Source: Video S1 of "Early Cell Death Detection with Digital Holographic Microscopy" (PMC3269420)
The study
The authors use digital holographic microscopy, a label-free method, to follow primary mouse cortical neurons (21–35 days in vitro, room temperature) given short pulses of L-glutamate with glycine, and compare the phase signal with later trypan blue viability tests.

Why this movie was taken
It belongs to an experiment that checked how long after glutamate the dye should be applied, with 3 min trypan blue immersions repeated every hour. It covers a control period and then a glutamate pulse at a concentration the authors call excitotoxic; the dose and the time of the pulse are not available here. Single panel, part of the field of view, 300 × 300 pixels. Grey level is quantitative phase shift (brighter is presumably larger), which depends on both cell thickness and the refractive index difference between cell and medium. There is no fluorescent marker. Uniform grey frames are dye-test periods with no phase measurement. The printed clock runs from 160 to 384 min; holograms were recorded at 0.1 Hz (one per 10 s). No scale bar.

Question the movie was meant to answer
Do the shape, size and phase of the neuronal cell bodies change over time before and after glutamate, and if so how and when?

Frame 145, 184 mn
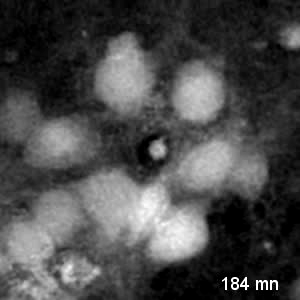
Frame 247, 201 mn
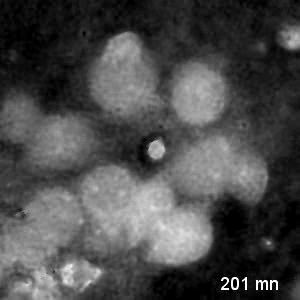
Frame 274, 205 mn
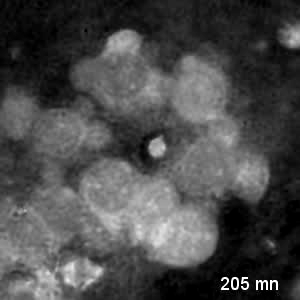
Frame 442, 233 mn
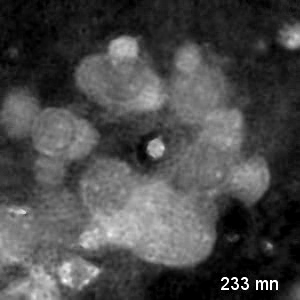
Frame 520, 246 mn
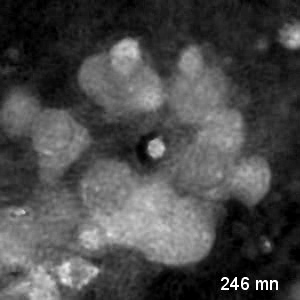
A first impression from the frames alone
A dense lobe present before the response stays dense, crosses the soma and ends as a compact bead. Seen: a lobe with a seam is already visible at 184 min, before swelling. As the soma pales, the lobe stays high in phase, spreads across the soma (246-253 min), becomes a block (268-321 min), shifts toward the opposite neuron and gathers into a bead by 384 min. It never mixes with the soma despite lying on or in it for about three hours. Inference: it may be a separate small cell or process (glia, microglia, apoptotic body) riding on the neuron, or a membrane-bound or gelled compartment such as a dendrite base that resists swelling. If it belongs to the neuron, part of that cell escaped the dilution, which would be unusual.

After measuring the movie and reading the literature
A dense cap persists beside a swelling neuron
In one of eleven cell bodies examined, a rounded cap at a neuron's narrow end became denser while the neuron swelled and paled after glutamate, and it ended as a bright bead; the paper's own pre-glutamate colour picture shows the cap already outlined, so it may simply be a separate small cell.

Whether the cap is part of the neuron could not be tested: there is no marker, no depth information and no second movie. What follows rests on one cell among eleven cell bodies screened.

Glutamate makes these neurons take up water and look paler in phase. On the drop-shaped cell the narrow end does the opposite. It starts dimmer than the soma (ratio 0.78); as the soma falls from 133 to 73 grey levels, the end rises from 103 to 141, and more in its core. It stays distinct to the end and finishes as a bead about 8 um away on the right border.

Three parts of the first reading need correction. The lobe was not dense beforehand. The seam at 184 min coincides with a one-step optical change of the whole field. And the lobe did not plainly cross the soma: over the dye gap its top edge stayed where it was while a second bright maximum appeared lower down, where a disc like the neighbour's condensing nucleus remains after the bead leaves. The authors describe nuclear condensation in this movie, so the 'block' is probably cap plus nucleus. Simple stacking at constant thickness does not fit the values.

The paper's Fig. 2 changes the balance. It is a bright-field image of the control cells before glutamate, and its layout matches this field. At the top of the drop cell sits a rounded, granular cap with its own outline and a neck, unstained by the dye. The cap therefore predates the response and is most simply a small cell or fragment attached to the neuron that did not dilute and rounded up. A similar bead lies between cells at lower left.

Evidence still favouring a part of the neuron is the matching time course, a second dense pole arising simultaneously, and a summed phase that stays within about 5% while the cell spreads. Against it, that second pole fades, ten of eleven cell bodies lack such a cap, and the cap's outline predates treatment. I put a separate body at about 50% and a neuronal compartment at about 35%.

The source reports swelling, blebs and nuclear condensation, and pictures the cap without comment. Work on poroelastic cytoplasm offers a principle for unequal dilution, nothing closer was found. What is left as new is modest: one cap whose phase rises while its neuron's falls.

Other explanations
1. Part of the neuron (swollen process base with gel- or organelle-rich cytoplasm) that resists dilution: about 35%. For: simultaneous opposite change, second dense pole, cell-box summed phase within about 5%. Against: own outline and neck before glutamate; the second pole fades from 145 to 97, so retention is not a general rule; not seen in 10 of 11 cell bodies.

2. Cap is a dendrite stub and the block at frames 562-964 is essentially the condensing nucleus: about 12% as the full account. Partial nuclear contribution is likely under all readings: two maxima coexist at 562-598 and again at 658, and the left cell's disc condenses over the same interval.

3. Simple stacking of a fixed-thickness lobe over a soma of 80 grey: about 3%. It predicts about 220-240 and the maximum is 155-160; the cap is brighter beyond the soma than over it at 442-520.

4. Focus or reconstruction: explains the 184-min seam, and may explain part of the changes across dye gaps, but not the persistent bright body.

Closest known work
Nearest: PMC3269420 (source, opened): same movie; reports dilution, retracting blebs and nuclear condensation, and its Fig. 2 shows the cap. Left as new: only that this cap gains phase while the soma loses it, and persists.
PMC4759786 (opened by keyword): phase fall as water entry in glutamate-treated neurons; passages seen concern the cell signal, not sub-regions.
PMC3758302 (opened by keyword): cortical neurons swell and bleb after NMDA; no dense compartment in passages seen.
PMC11816953 (opened by keyword): NMDA-induced dendritic blebs and organelle damage; different structure.
PMC13083957 (opened by keyword): poroelastic cytoplasm, solid versus fluid phase in blebs of non-neuronal cells; a principle only.
PMC7732746 (opened by keyword): nucleoplasm less dense than cytoplasm.
PMC11174527, PMC5690623 (opened by keyword): cell-death morphology by holographic tomography; condensed nuclei in excitotoxicity; no cap in passages seen.
Ten searches of titles and abstracts found no direct match; this is a limited search.

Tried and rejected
My first draft favoured uneven dilution inside the neuron (60%); Fig. 2, opened afterwards, shows the cap outlined before glutamate and lowered it. Dating the lobe from the 184-min seam: rejected. Summed lobe phase as proof of identity: 58-64k early, 93-114k as a block, 55-60k at the end, strongly threshold-dependent; at a low threshold the late mask merges with the nucleus. Clean translocation: contradicted by the unmoved top edge and the two coexisting maxima. General rule for swollen neurons: contradicted, 1 of 11. Drift: up to about 4 px late, small against 32 px. The lower-left bead region in a check was misplaced, corrected in a check. The screen in a check used hand-placed seeds; the far-right and far-left cells did not pale by that measure, so they are weak negatives.

